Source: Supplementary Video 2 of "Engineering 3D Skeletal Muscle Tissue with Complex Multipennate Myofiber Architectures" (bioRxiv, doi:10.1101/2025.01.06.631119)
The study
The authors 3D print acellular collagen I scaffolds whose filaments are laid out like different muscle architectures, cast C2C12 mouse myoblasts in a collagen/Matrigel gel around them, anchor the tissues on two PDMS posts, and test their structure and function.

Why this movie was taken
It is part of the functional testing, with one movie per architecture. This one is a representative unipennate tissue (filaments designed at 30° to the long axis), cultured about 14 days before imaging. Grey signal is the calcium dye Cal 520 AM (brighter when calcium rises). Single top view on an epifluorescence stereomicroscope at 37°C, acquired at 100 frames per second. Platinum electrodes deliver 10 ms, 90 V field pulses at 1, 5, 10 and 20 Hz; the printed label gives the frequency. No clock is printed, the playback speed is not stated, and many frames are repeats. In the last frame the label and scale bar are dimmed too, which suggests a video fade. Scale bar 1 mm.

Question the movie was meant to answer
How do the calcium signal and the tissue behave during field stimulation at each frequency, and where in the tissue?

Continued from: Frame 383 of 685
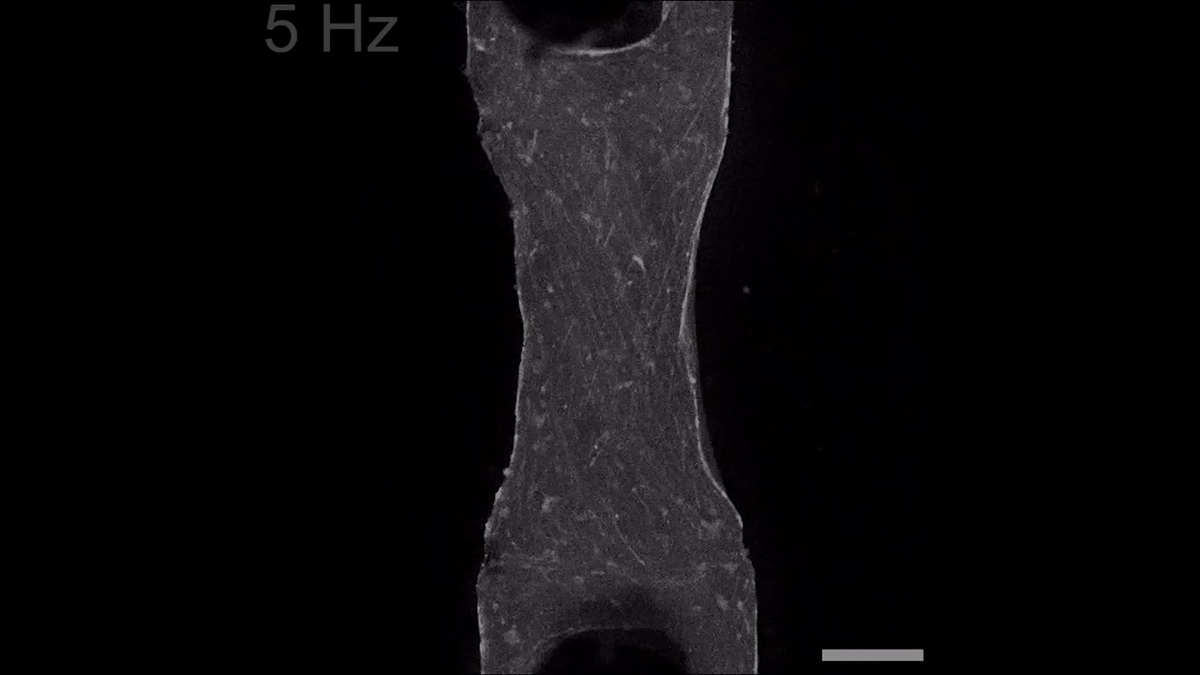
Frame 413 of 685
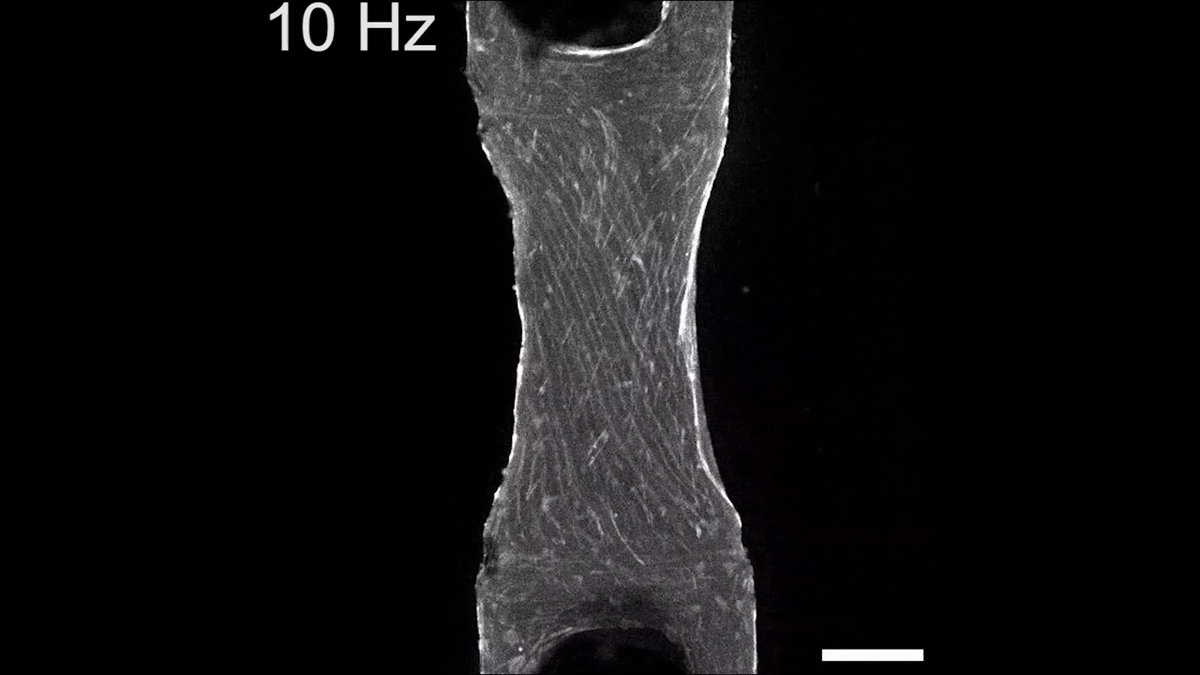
In a separate 10 Hz recording, the myotubes again begin at rest and then release calcium together. During the fade-in, Cal 520 stays low along the 30° waist fibres, and the mid-waist edge bundle holds a steady weak glow instead of the flashes seen in the 1 Hz recording. The slanting upper-shoulder fibre shows faintly and disappears, and short stretches of both free edges brighten, so a little spontaneous activity persists.

The waist fibres, both free edges and the post rims then brighten within about five video frames, after the label and scale bar have reached full brightness, so the fade cannot cause this. The same parallel set is recruited, showing that the myotubes still couple excitation to calcium release. Calcium does not fall over the following frames but stays near its new level, as expected when pulses 100 ms apart release calcium before SERCA removes the last.

Force builds with it. The shoulders draw together by about 7 µm at the first rise and about 41 µm six frames later, already more than twice a 1 Hz twitch, while mid-waist hardly moves. Because shortening does not depend on image brightness, this is direct evidence that twitches are summing.

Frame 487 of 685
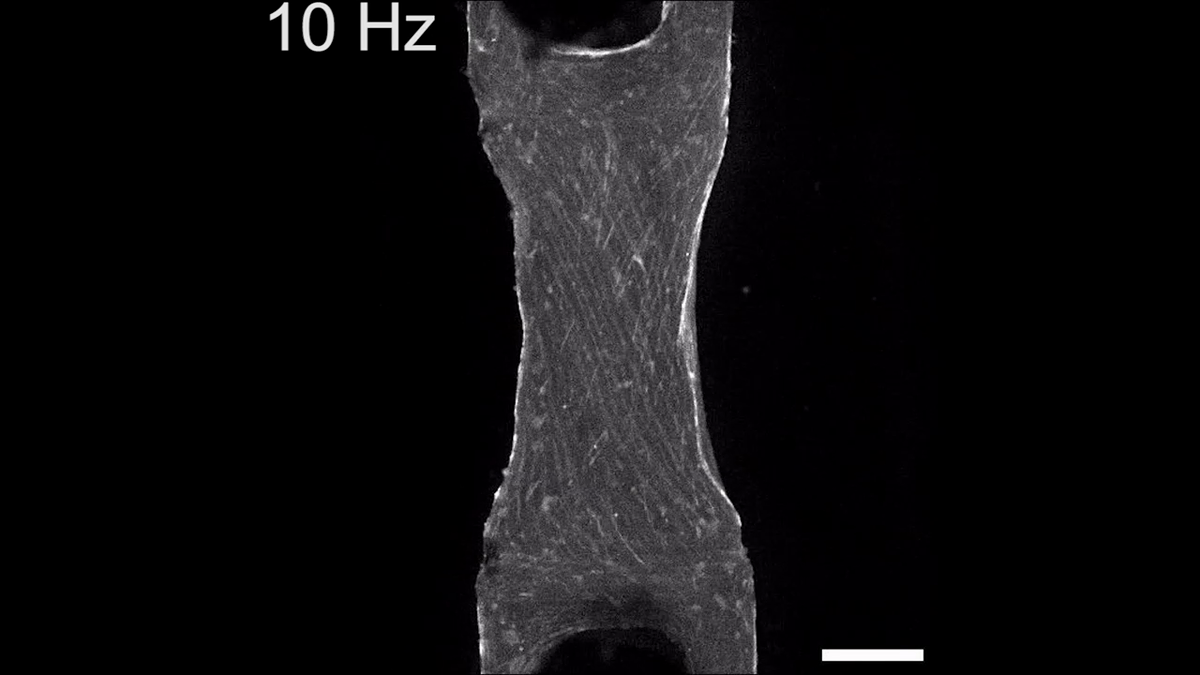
The myotubes hold calcium and force well above rest through the 10 Hz train, with partial clearance between releases. At first Cal 520 stays near its peak along the 30° waist fibres and free edges, with little ripple. Then a rhythmic rise and fall emerges and grows, while the peaks sink slightly. By now the waist swings between about half and four fifths of its early elevation, and the present frame falls in the lower part of a cycle. The growing ripple means more of each release is cleared before the next, as if release is shrinking or uptake is quickening. With every second frame examined, the cycles cannot be matched to single pulses.

Mechanically, the tissue is close to fused. Shortening reaches about 49 µm between the shoulders and stays at 40–48 µm, with a ripple of only a few micrometres, and the post rims stand about 45 µm closer than at rest. Twitches 100 ms apart therefore merge in force while calcium still oscillates, because myofilaments and gel relax more slowly than calcium is cleared.

The compact cells change little and the label is constant, so fading is not the cause, and bleaching would not produce the cycles.

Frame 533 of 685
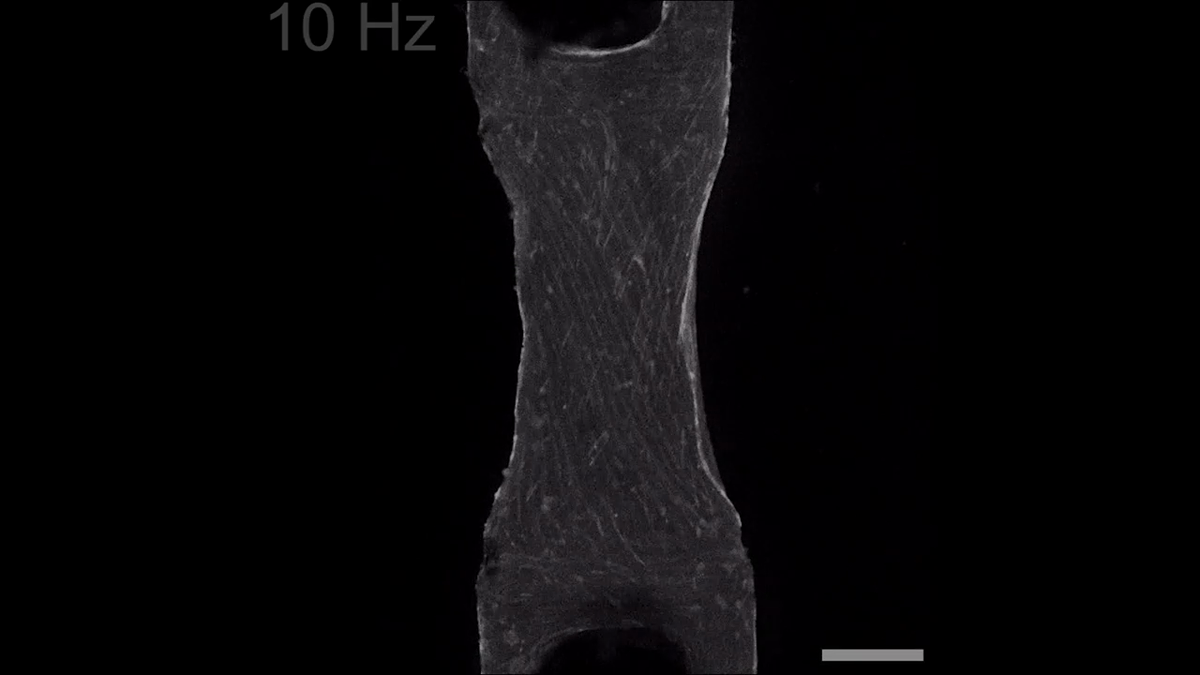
The myotubes remain driven to the end of the 10 Hz recording, neither failing nor pausing. Cal 520 keeps cycling in small, regular steps along the 30° waist fibres, the slanting shoulder fibres and especially the mid-waist edge bundle. Peaks hold about four fifths of the early elevation and troughs about half of it, so SERCA never completes recovery between releases. The apparent climbs and drops here are successive phases of this ripple, too fast for views every second frame to follow pulse by pulse; a separate rebound after failure is not needed. The compact cells change less, so most of this is myotube calcium.

The contraction is maintained. Shortening stays at about 37–48 µm between the shoulders, a little below its early plateau near 47 µm, and mid-waist landmarks hardly move. The small loss of force accompanies the lower calcium peaks, which suggests mild fatigue or reduced release, though gel creep could contribute.

The video then fades. Corrected against the label and scale bar, calcium is still cycling at the same level, so the final dimming says nothing about recovery, and relaxation after the train is not shown.

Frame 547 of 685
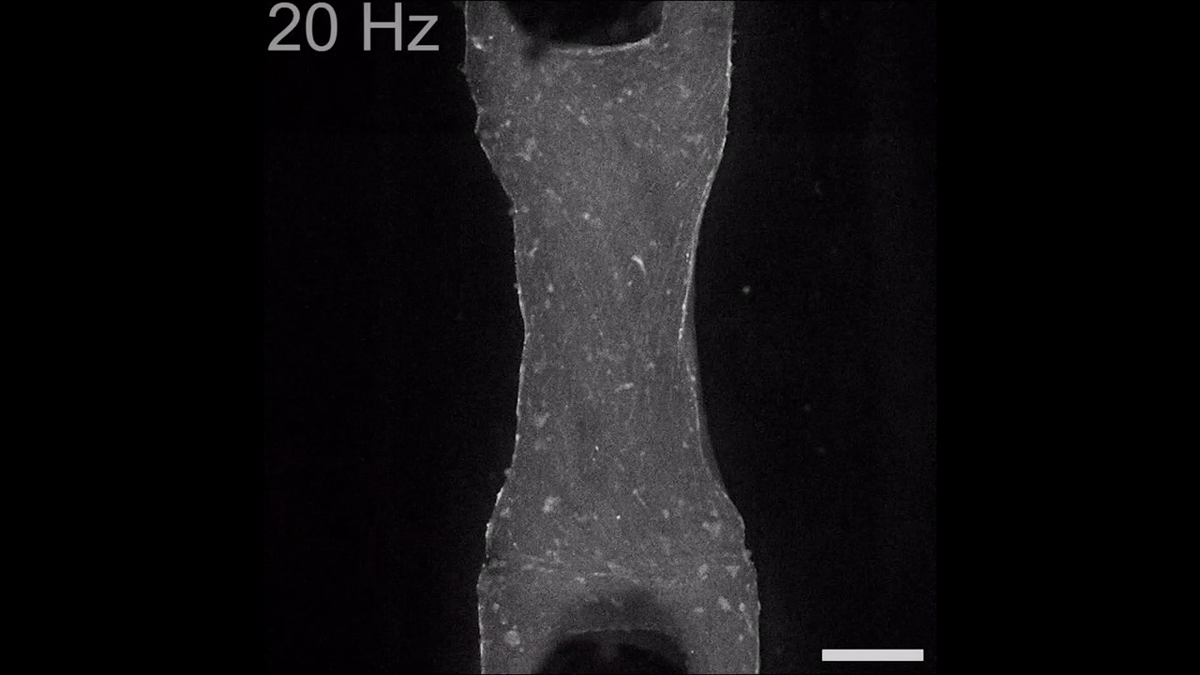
The myotubes start the separate 20 Hz recording at rest, with no collective calcium release yet. As the 10 Hz recording faded out, the 30° waist fibres and mid-waist edge bundle were still lit, because the train was still running. Here most of those fibres merge into the background, and the bundle shrinks to a thin, beaded edge.

The growing overall brightness is fade-in, with a different display scale, rather than rising calcium. It follows the label and scale bar, and once allowance is made for it the waist and both edges are flat. Compact cells stand out because their signal persists without a pulse, further supporting a lack of excitation–calcium coupling.

The tissue has also relaxed. The distance between the shoulders is about 40 µm longer than at the end of the 10 Hz train and close to its resting value before that train. Distances within the tissue do not change when the sample is repositioned, so this is recovery from contraction between the recordings. It shows that the 10 Hz contraction was reversible, and gives a true resting baseline for pulses 50 ms apart.

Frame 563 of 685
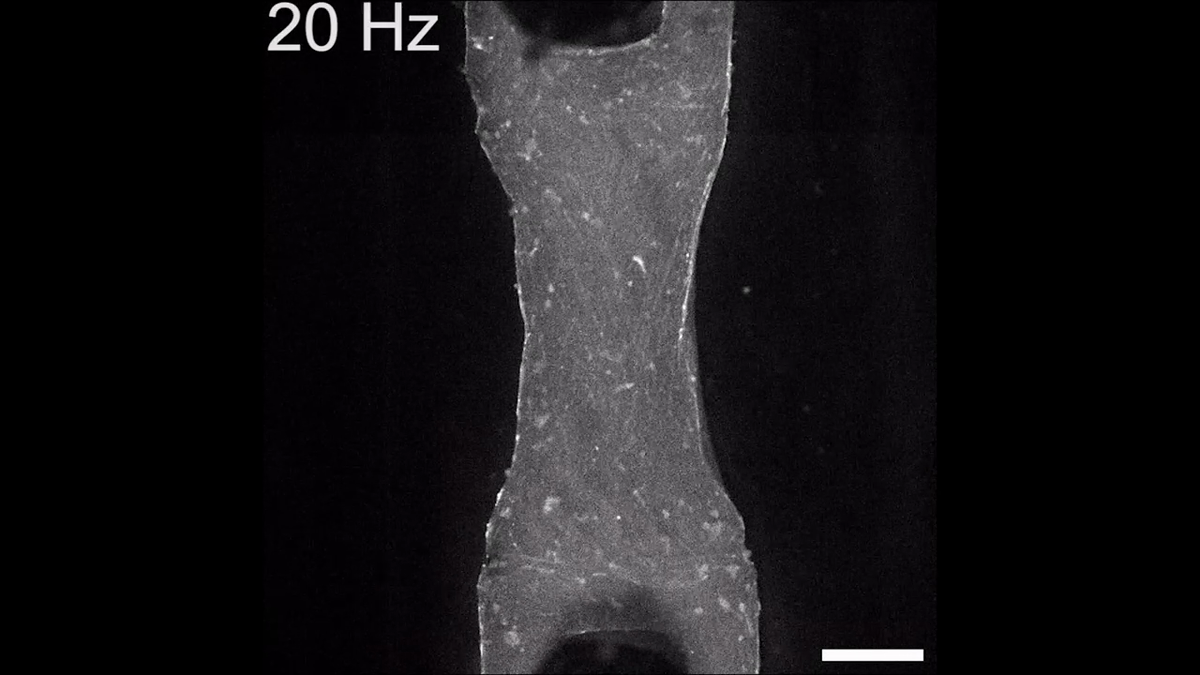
The myotubes still show no collective calcium release, although the label has now reached full brightness. Single fibres fire instead. A thin strand crossing the upper shoulder brightens and fades during the fade-in, and later similar strands near the opposite free edge and across the shoulder beside the lower post stand out, while the 30° waist fibres stay faint. The mid-waist edge bundle, which flashed repeatedly before and between 1 Hz pulses, is now silent and holds a steady level. Spontaneous activity has thus dwindled to a few strands near the posts, perhaps because the preceding trains left the membrane less excitable, though the rest between recordings is unknown.

If effective 20 Hz pulses were already arriving, Cal 520 should rise across the waist and both edges together, so pacing probably has not begun. Failed excitation would also leave the tissue dim, but the fibres have not yet been seen to respond and then fail.

The shoulders keep their resting distance to within about 2 µm, so no contraction is under way, and the relaxed state already reached is stable.

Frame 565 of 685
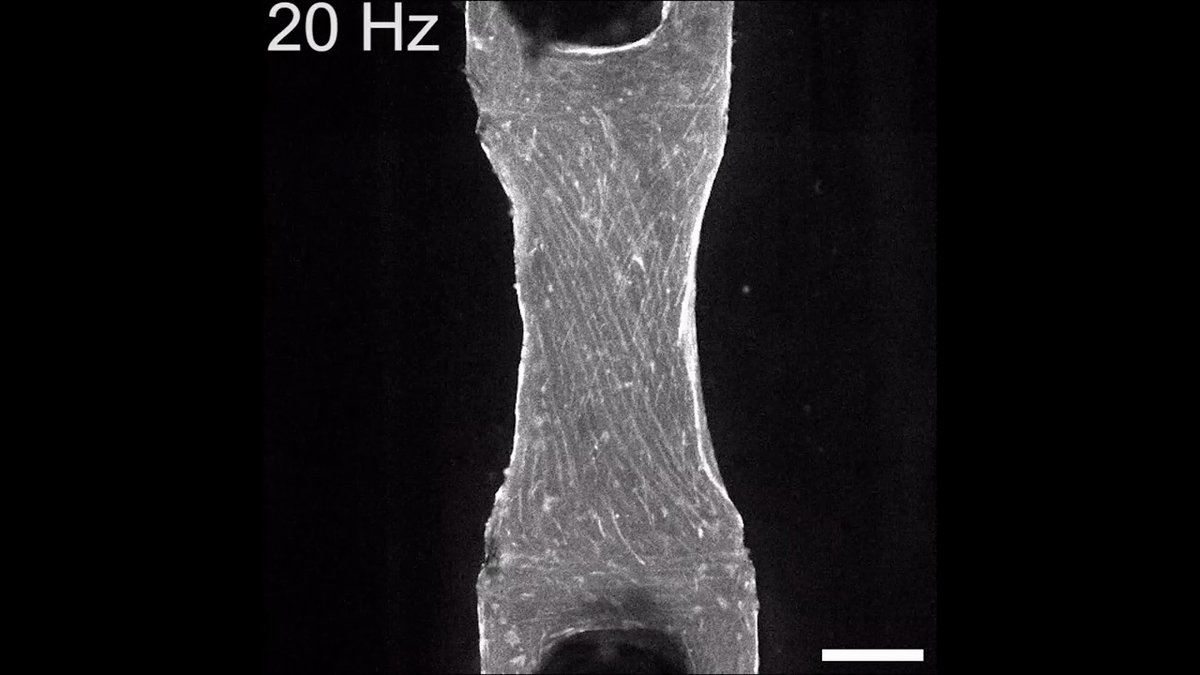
The myotubes now release calcium together at what is probably the start of the 20 Hz train. Cal 520 jumps within one video frame along the parallel oblique waist fibres, the opposite-slanting minority near the upper shoulder, both free edges and the post rims, then stays high in the next. With no visible wavefront, this fits the field depolarising each myotube directly. The label was already fully bright and the compact cells change far less, so the fade-in is not the cause. This response also makes failed excitation unlikely as the reason for the preceding quiet.

The mid-waist edge changes from a thin beaded line to a broad band, revealing a bundle that was largely dim at rest. If playback is real time at 30 frames per second, as the 1 Hz spacing indicates, one frame is shorter than the 50 ms pulse interval, so this jump probably reflects one release rather than summation.

Contraction follows at once. Landmark cells at the two shoulders have moved together by about 16 µm, close to a whole 1 Hz twitch, while mid-waist moves little.

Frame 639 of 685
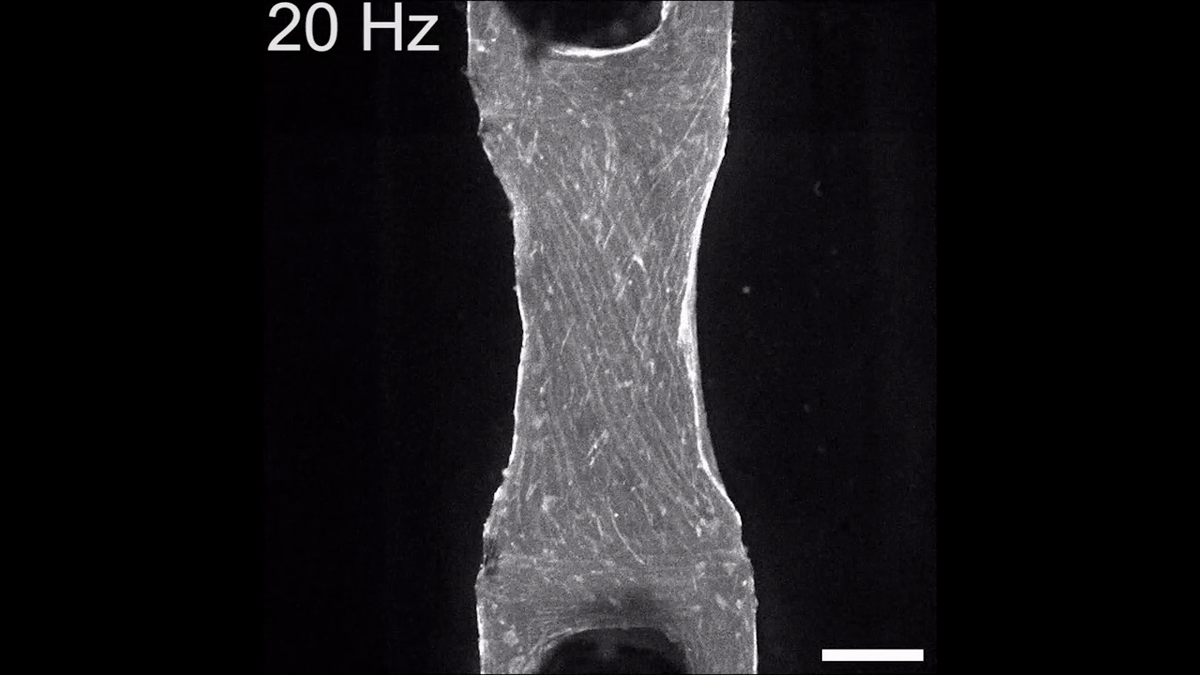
The myotubes pass from a first twitch into a sustained, fused contraction. After the first jump, Cal 520 climbs a little further along the waist fibres, shoulder strands and mid-waist edge bundle within about four video frames. The first release therefore supplies most of the rise, and later ones keep it topped up. Any ripple between pulses is now barely above noise, unlike the clear cycles at 5 and 10 Hz, so calcium itself is nearly fused at 50 ms spacing.

Force builds more slowly. The shoulders draw together from about 16 to nearly 50 µm over the next dozen frames, about 0.4 s, and then hold at 42–51 µm. That is roughly 2.7 times a 1 Hz twitch and only slightly more than at 10 Hz, so the tissue is near its tetanic plateau for these rates. In other C2C12 tissues force kept rising to about 35 Hz (PMC9421439), so this need not be its maximum.

Meanwhile the calcium signal sags by about a quarter of its rise without returning to rest. Shortening barely falls, which suggests calcium stays above the level needed to hold this contraction. Weaker release, channel inactivation or some bleaching could cause the sag.

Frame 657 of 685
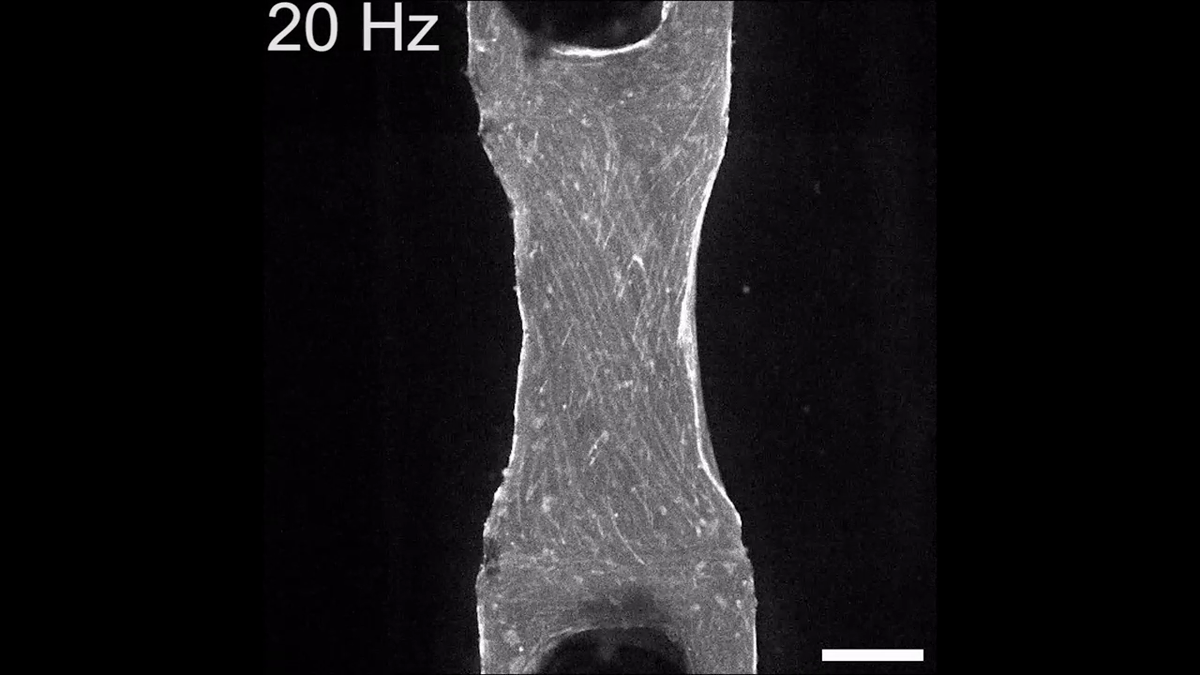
The myotubes stay in a sustained, partly elevated calcium state through this stretch of the 20 Hz recording, with at most a slight further sag. Cal 520 still outlines the parallel 30° waist fibres, the slanting shoulder strands, both free edges and the curved fibre near the lower post. The mid-waist edge bundle and lower waist fibres dim only a little, and none of the pulse-by-pulse cycling seen at 5 and 10 Hz stands out from noise.

Release and SERCA uptake are therefore nearly balanced, and the cells do not recover between pulses. Views every second frame would not miss a large ripple, since pulses 50 ms apart would fall at different phases, but a small one is possible. Very slow clearance after pacing stopped would look similar for calcium, yet the maintained contraction makes it less likely.

The shoulders stay about 48 µm closer than at rest, varying by only 2–3 µm, and the post rims remain about as close as before. This is a steady tetanic contraction against the anchors: it neither grows nor visibly relaxes, so force is being held although the calcium signal is below its early peak.

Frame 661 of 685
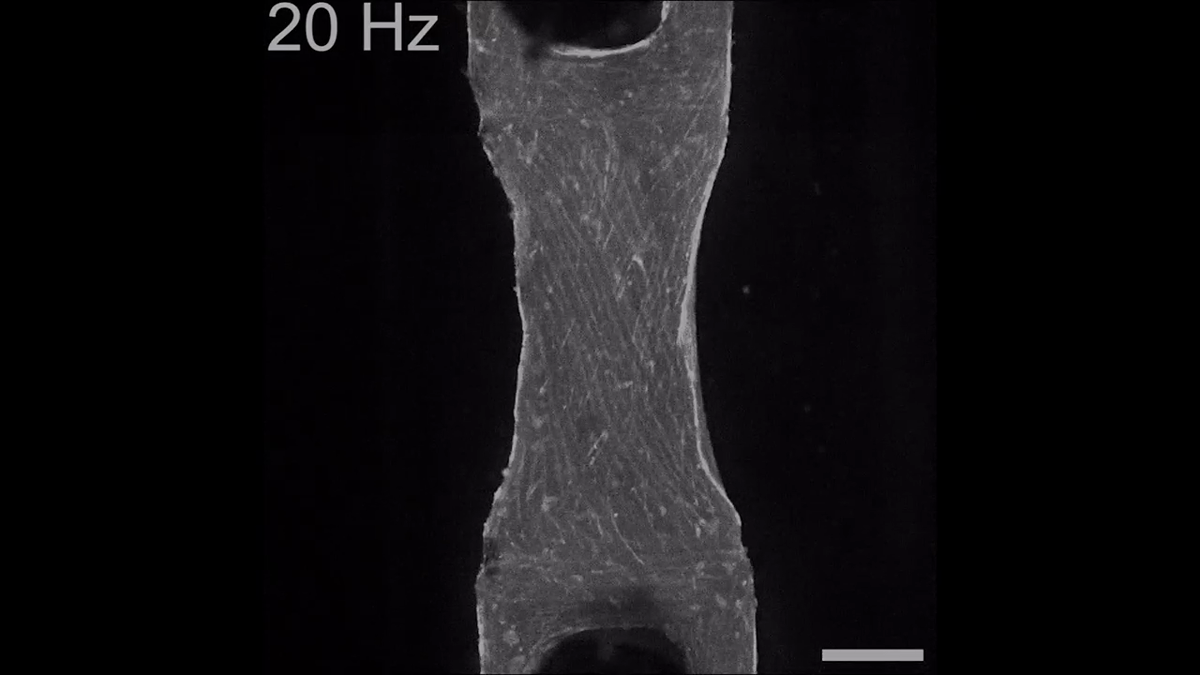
The myotubes still hold calcium above rest as the 20 Hz recording ends. The overall dimming is the video fading out rather than SERCA clearing calcium, because the label, scale bar and non-responsive compact cells darken along with the tissue. Within that fade, the parallel 30° waist fibres and the curved fibre near the lower post stay distinct from their surroundings, and the mid-waist edge bundle remains a broad band instead of shrinking to the thin, beaded line seen at rest. The slanting shoulder strands look weaker, but the fade makes a small local fall in calcium impossible to judge.

The contraction is held too: the shoulders remain about 50 µm closer together than before the train, the same as in the preceding stretch. Both signals therefore agree that the muscle is still in tetanus when the fade begins. No drop to rest comes first, so the recording does not show how quickly these myotubes would clear calcium or relax after 20 Hz pacing.

